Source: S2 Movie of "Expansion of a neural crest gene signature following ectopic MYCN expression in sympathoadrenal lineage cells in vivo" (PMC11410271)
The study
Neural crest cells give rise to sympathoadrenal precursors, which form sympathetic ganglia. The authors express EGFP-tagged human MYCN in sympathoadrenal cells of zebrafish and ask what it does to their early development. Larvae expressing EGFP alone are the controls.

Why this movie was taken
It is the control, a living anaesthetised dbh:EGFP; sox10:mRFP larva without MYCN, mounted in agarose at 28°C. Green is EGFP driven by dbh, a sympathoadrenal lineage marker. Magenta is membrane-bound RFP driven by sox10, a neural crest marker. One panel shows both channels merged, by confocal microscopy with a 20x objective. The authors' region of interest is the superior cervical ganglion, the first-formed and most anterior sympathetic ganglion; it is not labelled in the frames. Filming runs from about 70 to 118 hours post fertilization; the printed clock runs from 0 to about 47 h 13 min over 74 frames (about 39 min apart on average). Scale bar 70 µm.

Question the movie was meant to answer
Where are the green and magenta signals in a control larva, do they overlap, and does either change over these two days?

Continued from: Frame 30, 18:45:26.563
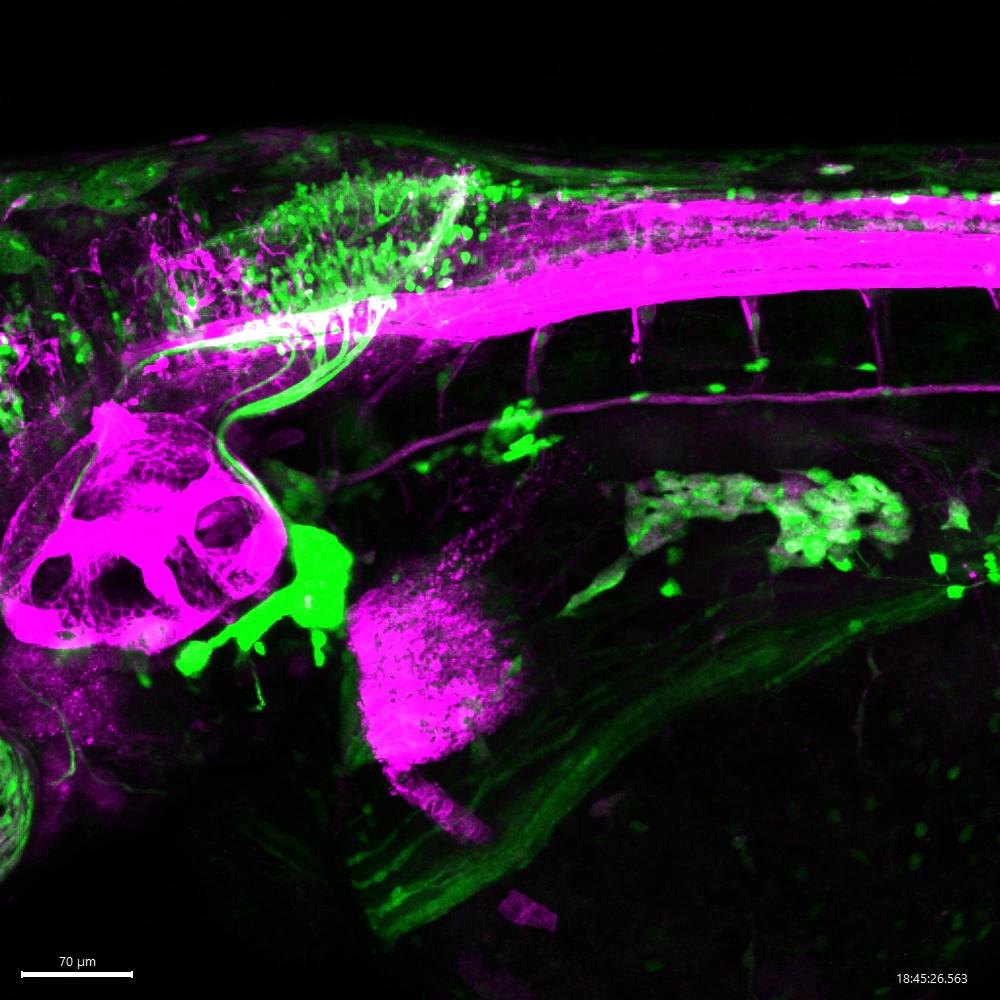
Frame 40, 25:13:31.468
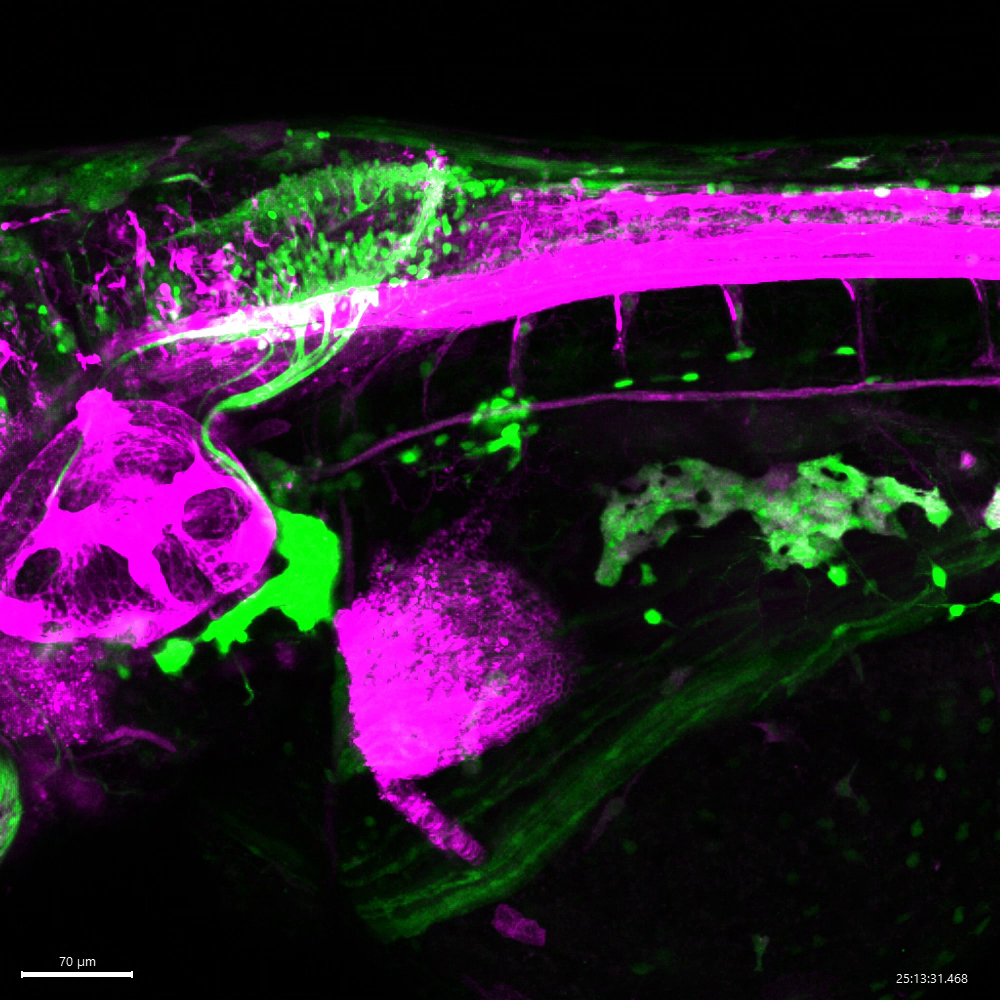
The presumed sympathetic knot loosens over these six hours while one arm of it grows ventrally. Its dbh-positive cells open gaps along the lateral line nerve, and the lower group gathers at the top of a thick ventral extension that ends in a long fine process, probably a neuron putting out its axon. EGFP persists, mRFP overlap is weak and confined mainly to the lower group, and there is no clear division, so these cells are probably changing contacts and shape without losing identity. The compaction of the first 15 hours was therefore not lasting.

Beneath the presumed vagal ganglion, the small cellular projection on its tailward lobe shortens and merges into the mass, while the headmost lobe separates late; ganglion cells are probably still sorting.

The angular cluster becomes a perforated sheet. Its headward strand thickens and shortens as its tailward end reaches toward the stellate cell, again suiting pigment cells. The dbh-positive cells below it keep sinking, by a further 10-20 µm relative to the lateral line nerve, perhaps carried by the growing gut, and their neurites are clearer.

The presumed fin cartilage widens abruptly within the last two hours, too fast for growth alone, so the fin probably tilted.

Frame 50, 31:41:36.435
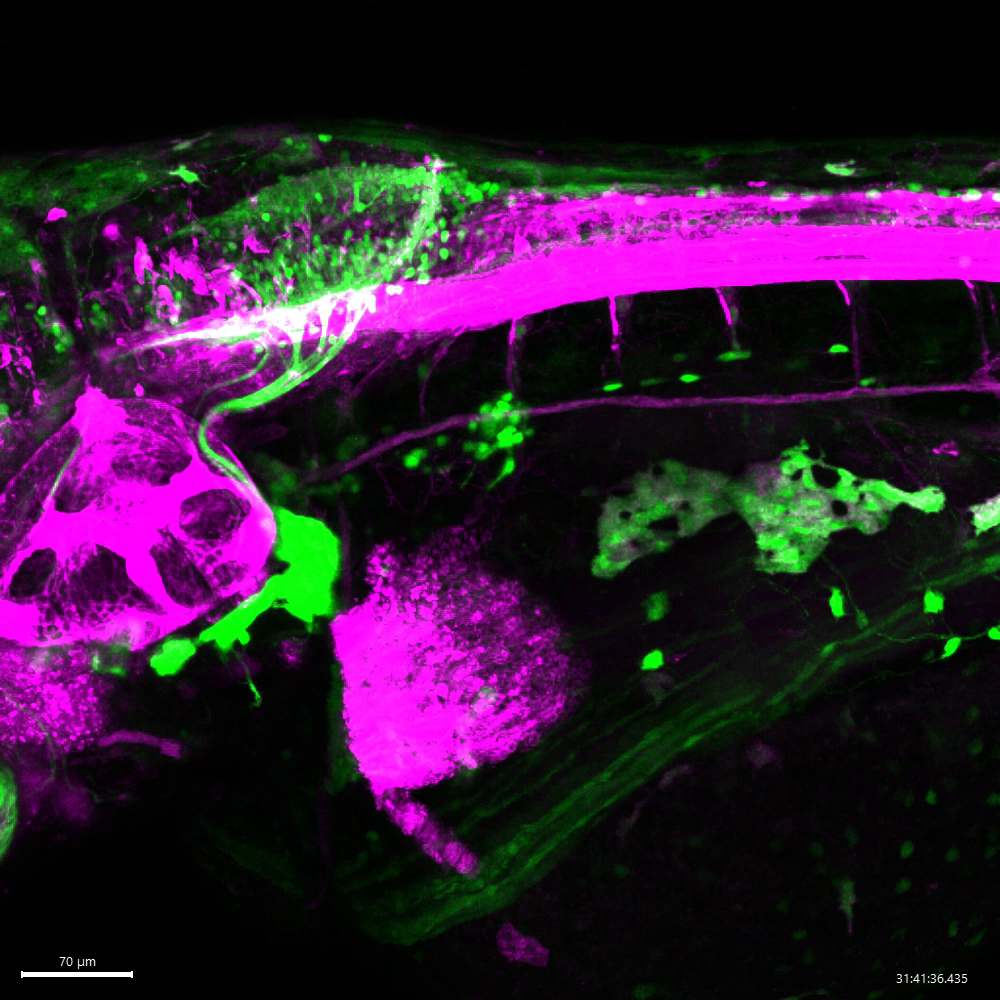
The knot now loses nearly all its remaining sox10:mRFP. In the authors' isolated ganglion (S6 Movie) the overlap falls steeply at about 29-30 h, while knot EGFP is still bright and the lateral line nerve keeps most of its mRFP, so this is probably loss of lingering RFP as the neurons mature. Cells look rounder and more separate without clear division. A distinct cell body rounds up on the ventral extension about 35 µm below the nerve and trails a long process, probably a neuron leaving the main clump or lengthening its axon.

The dbh-positive cells beneath the angular cluster are probably enteric neurons carried by the gut. They sink together by another 12-24 µm while the lateral line nerve and cluster barely move, and their fine neurites persist. Gut growth or a developing swim bladder could drive this. I would therefore no longer group these tailward cells with the sympathetic chain. A dimmer, process-bearing body beside one of them stays visible throughout.

Along the lateral line nerve, a dim EGFP-positive cell brightens gradually between two established cells. This may be late dbh activation in a sympathetic precursor, or a cell entering the imaged depth.

The angular sheet's headward part closes several holes, while its tailward part keeps open gaps and thin arms, so remodelling continues.

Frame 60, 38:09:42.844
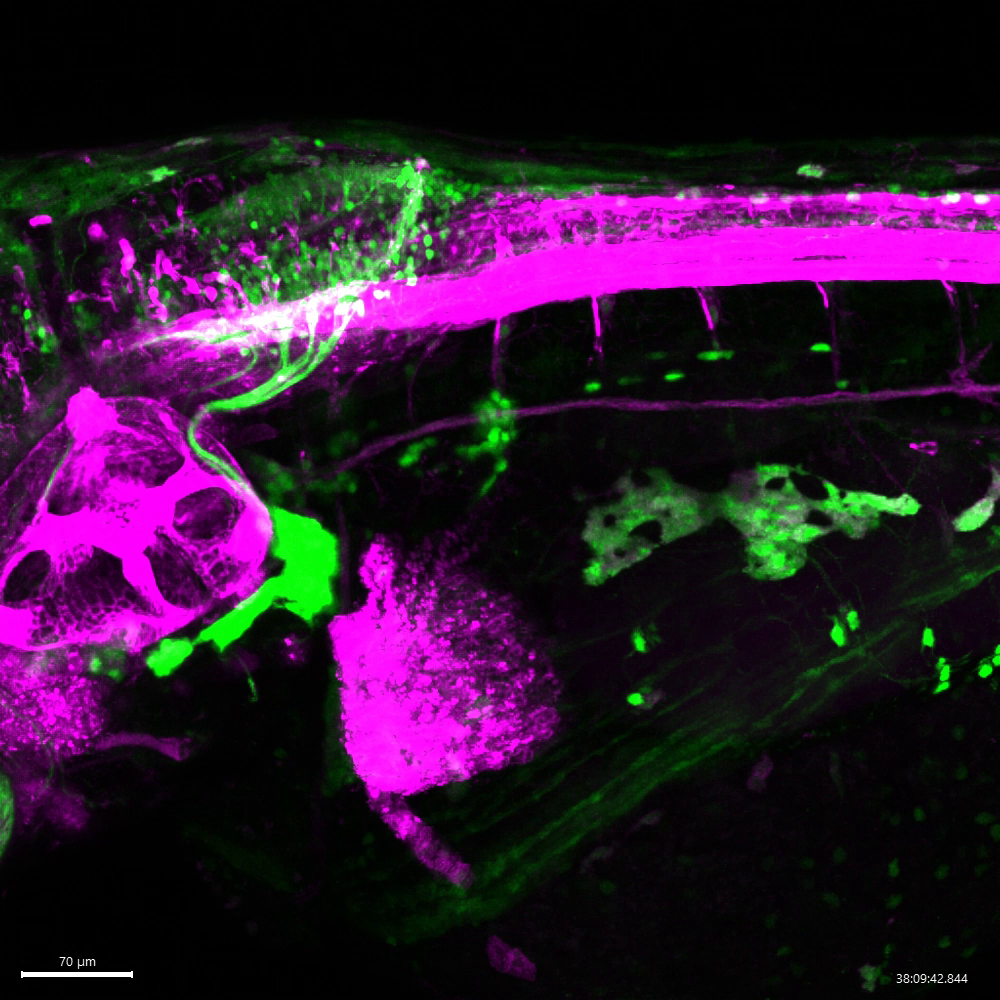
The gut carrying the presumed enteric neurons is probably contracting. Its dbh-positive cells appear single, then smeared or doubled, then single again, while the lateral line nerve and angular sheet stay sharp; that fits cells moving while each stack is recorded, as intestinal motility would allow (regular contractions by 4 days in other larvae, PMC7859111). The doublets are therefore not evidence of division. The dim process-bearing body beside one of these cells keeps its place and its processes throughout, so it is probably a real cell or neurite swelling and not a motion copy.

The presumed superior cervical knot gradually narrows across the lateral line nerve, its outlying cells drawing into an upper clump above the ventral tail. Cells are probably renewing contacts, though a slight rotation could contribute. EGFP persists but dims by about a fifth, as it does in hindbrain and vagal cells, so bleaching or depth is likelier than a fall in dbh. Overlap with mRFP disappears from the isolated ganglion (S6 Movie) by about 36 h, and there is no clear division. The dim cell farther along the nerve also persists, supporting a genuine addition to the visible chain.

The angular sheet reopens holes in its headward half and withdraws its spiky upper arms, while its tailward neighbour becomes spindle-shaped, again suiting pigment cells.

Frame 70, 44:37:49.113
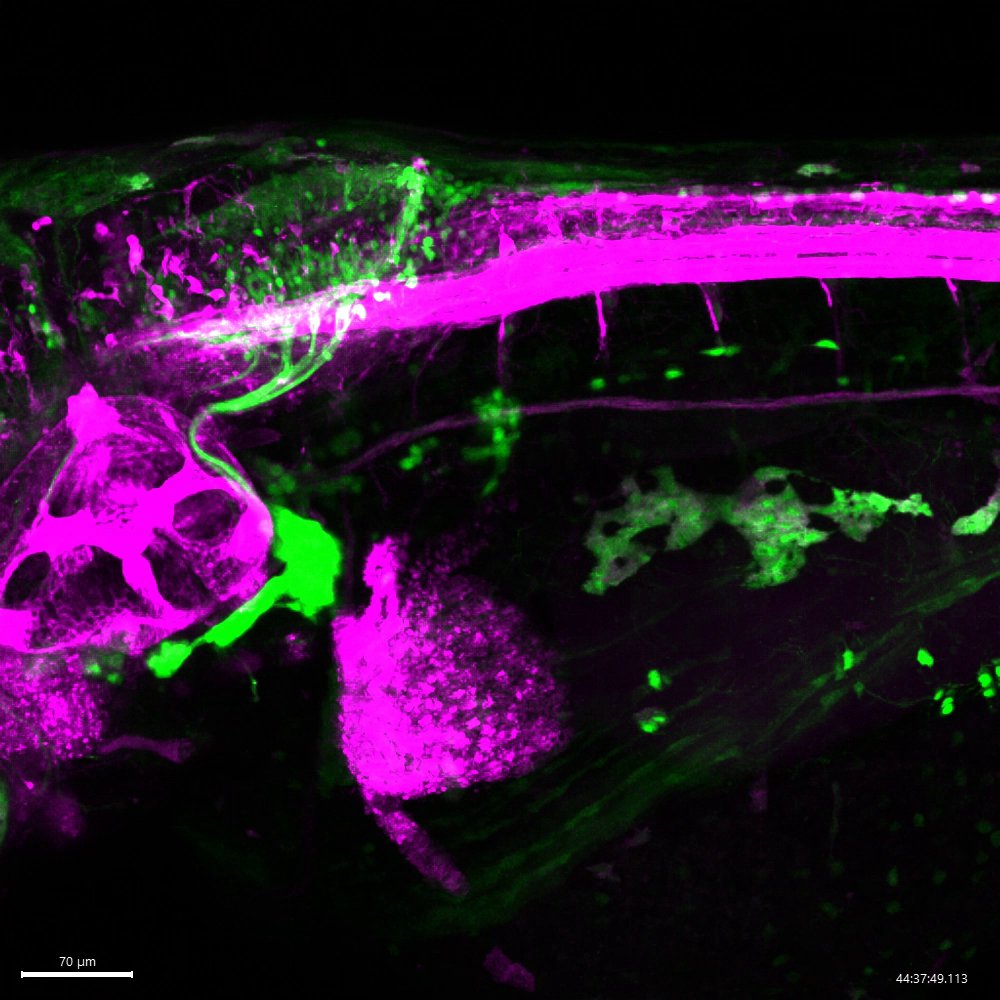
The control sympathoadrenal lineage keeps its identity while its contacts loosen again. The presumed superior cervical knot spreads modestly across the lateral line nerve, with gaps between its cells. The narrowing I described was therefore reversible, perhaps partly from rotation. On the ventral tail, the bright cell body fades from its old place between about 38 and 42 h while one about 14 µm farther ventral becomes prominent, and the tip reaches less far. The same neuron's body has probably moved down its own process. EGFP persists but continues to dim along with that of the hindbrain, with no detectable mRFP overlap and no clear division, and the chain along the nerve holds position, including its dim later cell.

The presumed enteric neurons gradually sink a further 10-25 µm while the lateral line nerve stays put, supporting passive transport by the growing gut. Doublets come and go among them, again fitting contractions during the scan.

Fine, branching dbh-positive processes become visible within about 80 minutes between the nerve and the sheet's tailward end, and persist. They may be growing axons, though a depth change could reveal them.

The angular sheet's headward holes enlarge and open to its edge, and its tailward arm thins, so its cells are probably retracting. An mRFP-positive cell above that arm leaves early, probably by migrating.

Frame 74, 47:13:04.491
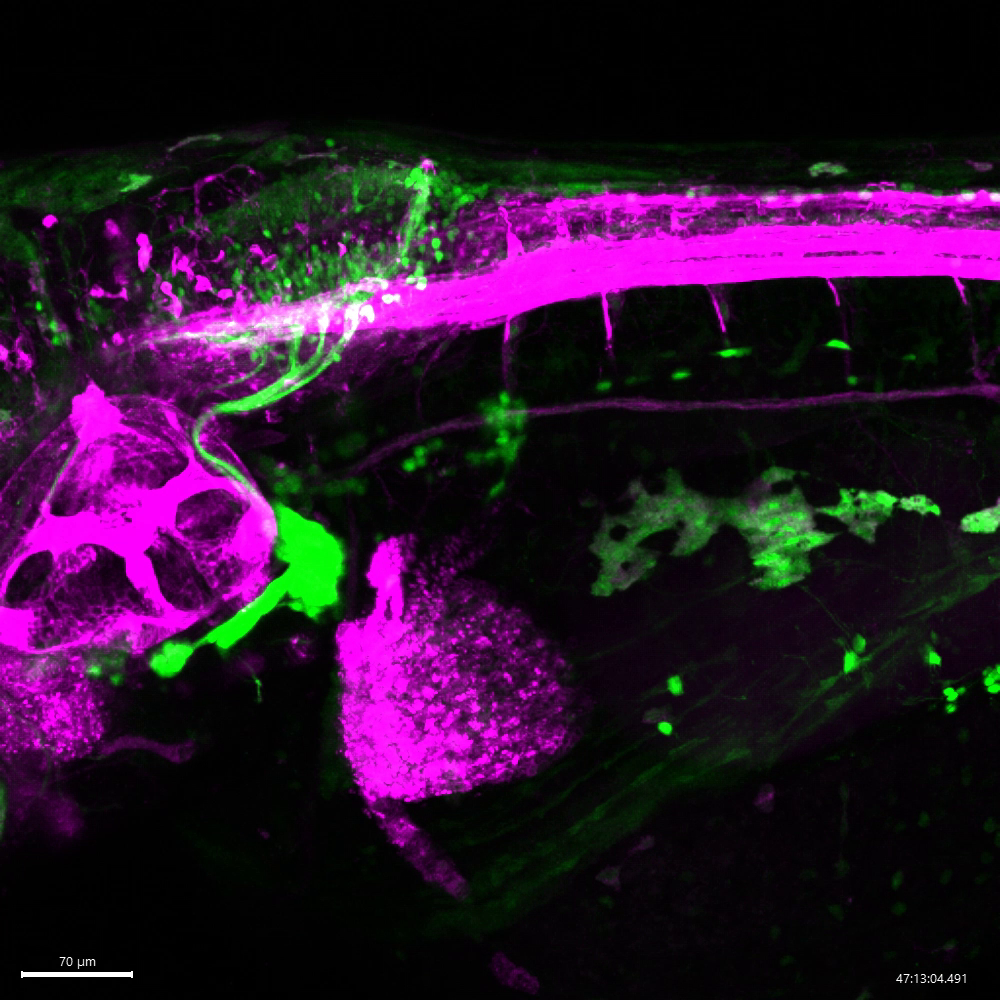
The control larva ends with its presumed superior cervical knot established and nearly unchanged over these 2.6 hours. Its dbh-positive cells straddle the lateral line nerve and keep their gaps and ventral tail. Their EGFP is still clear, though dimmer than at mid-movie, and mRFP overlap is absent in the isolated ganglion (S6 Movie). Nor does the chain along the nerve visibly gain or lose cells. Across the movie, this fits sympathoadrenal cells that have shed their remaining sox10 label yet still adjust their contacts, although persistent EGFP alone does not prove ongoing dbh transcription. Hindbrain EGFP has dimmed at least as much, so the fading is not specific to the ganglion. Clear overlap stays in the hindbrain tracts and the angular sheet; in the tracts, stacked layers remain an alternative to co-expression.

The presumed enteric neurons shift a few micrometres further tailward and ventrally relative to the body, again probably carried by the gut. One appears doubled, then single, then doubled again, which favours contractions during the scan over division. The fine process between this cell and the angular sheet, probably an axon, persists.

In that sheet, the dorsal hole of the tailward lobe fills in while the thin arm narrows to a near break, so its probable pigment cells are still remodelling.

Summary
In this control larva, neural crest derivatives have already diverged by clock 0. The sympathoadrenal cells express dbh:EGFP and keep only a little sox10:mRFP, while mRFP marks mainly glial-like, ear and fin tissues. From 0 to about 15 h, the loose dbh-positive cells near the front of the lateral line nerve gather into a knot. The authors' isolated view of this larva (S3 Movie) confirms it as the superior cervical ganglion. From about 9 h it sends ventral processes, and by 28 h a distinct cell body with a long process hangs below it. The knot loosens by 25 h, narrows by 38 h and spreads slightly by 44–47 h. Contacts are therefore probably still adjusting, though body rotation may contribute. No division is clear in it. Smaller dbh-positive cells persist along the nerve, with one dim addition brightening from about 24 h.

Farther down, scattered dbh-positive cells, probably enteric neurons, sink away from the nerve from early in the movie, one of them by about 120 µm in all, probably carried by the gut. The angular cluster changes from separate spiky cells to a sheet by 17 h, then opens holes, behaviour more like pigment cells than a ganglion.

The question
Largely answered. EGFP lies in the superior cervical ganglion, the chain, hindbrain neurons, dorsal spinal cells and a probable vagal ganglion; mRFP lies mainly in spinal cord, nerves, ear and fin. In the ganglion the two overlap weakly. The co-localised signal isolated by the authors from this larva (S6 Movie) fluctuates until about 29 h, falls steeply at 29–30 h and is gone by about 36 h. Its early loss is not general fading: to 31 h the ganglion's mRFP excess drops by about 90%, while the lateral line nerve loses about 20%. Ganglion EGFP stays bright until about 34 h, then dims by roughly a quarter to a third, but hindbrain EGFP dims even more, so bleaching or depth is the likely cause. Other overlap lies in hindbrain tracts, the angular cluster (from 0:00) and dorsal spinal spots. Where the lateral line nerve crosses the knot, the pale line is stacking. EGFP saturation and the missing stages before 70 hours prevent us from measuring dbh expression or seeing when sox10 first falls.

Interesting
1. The angular cluster carries both signals from the start. It roughly doubles in area by 31 h, then shrinks by about a third, and its mRFP-to-EGFP ratio never rises (0.43 at 0 h, 0.35 at 31 h, 0.32 at the end). In the EGFP-MYCN larva (S7 Movie) a sheet in the same place shows mRFP with almost no EGFP, which argues against crystals simply reflecting both lasers and suggests that EGFP here comes from this reporter line. The sheet is probably of pigment lineage. I am moderately sure. Reporter-free siblings, spectral imaging or an iridophore marker such as pnp4a would test this.

2. The presumed enteric neurons sink together and sometimes appear doubled, which suggests gut growth and contractions during the scan; regular gut contractions are known by 4 days (PMC7859111). I am moderately sure of transport, less sure of identity. HuC/D with Phox2b staining, fast imaging and blocking contraction would test both.

3. Branched mRFP cells in the hindbrain (9:42–16:49) give way to more compact bodies by 47:13, and mRFP becomes concentrated in thin segments of the spinal nerves beside the cord (16:49 onward). Glia may be maturing and beginning to myelinate, although depth changes could contribute. My confidence is low to moderate. An mbp reporter, single-cell tracking and electron microscopy would test this.

4. Below the presumed vagal ganglion, one detached dbh-positive cell rounds up at about 6–7 h, is two-lobed by 9:42 and is two separate cells by about 11 h, which then join or approach the ganglion. It is the best candidate for a division in this movie. My confidence is low to moderate; a nuclear reporter filmed every few minutes would test it.

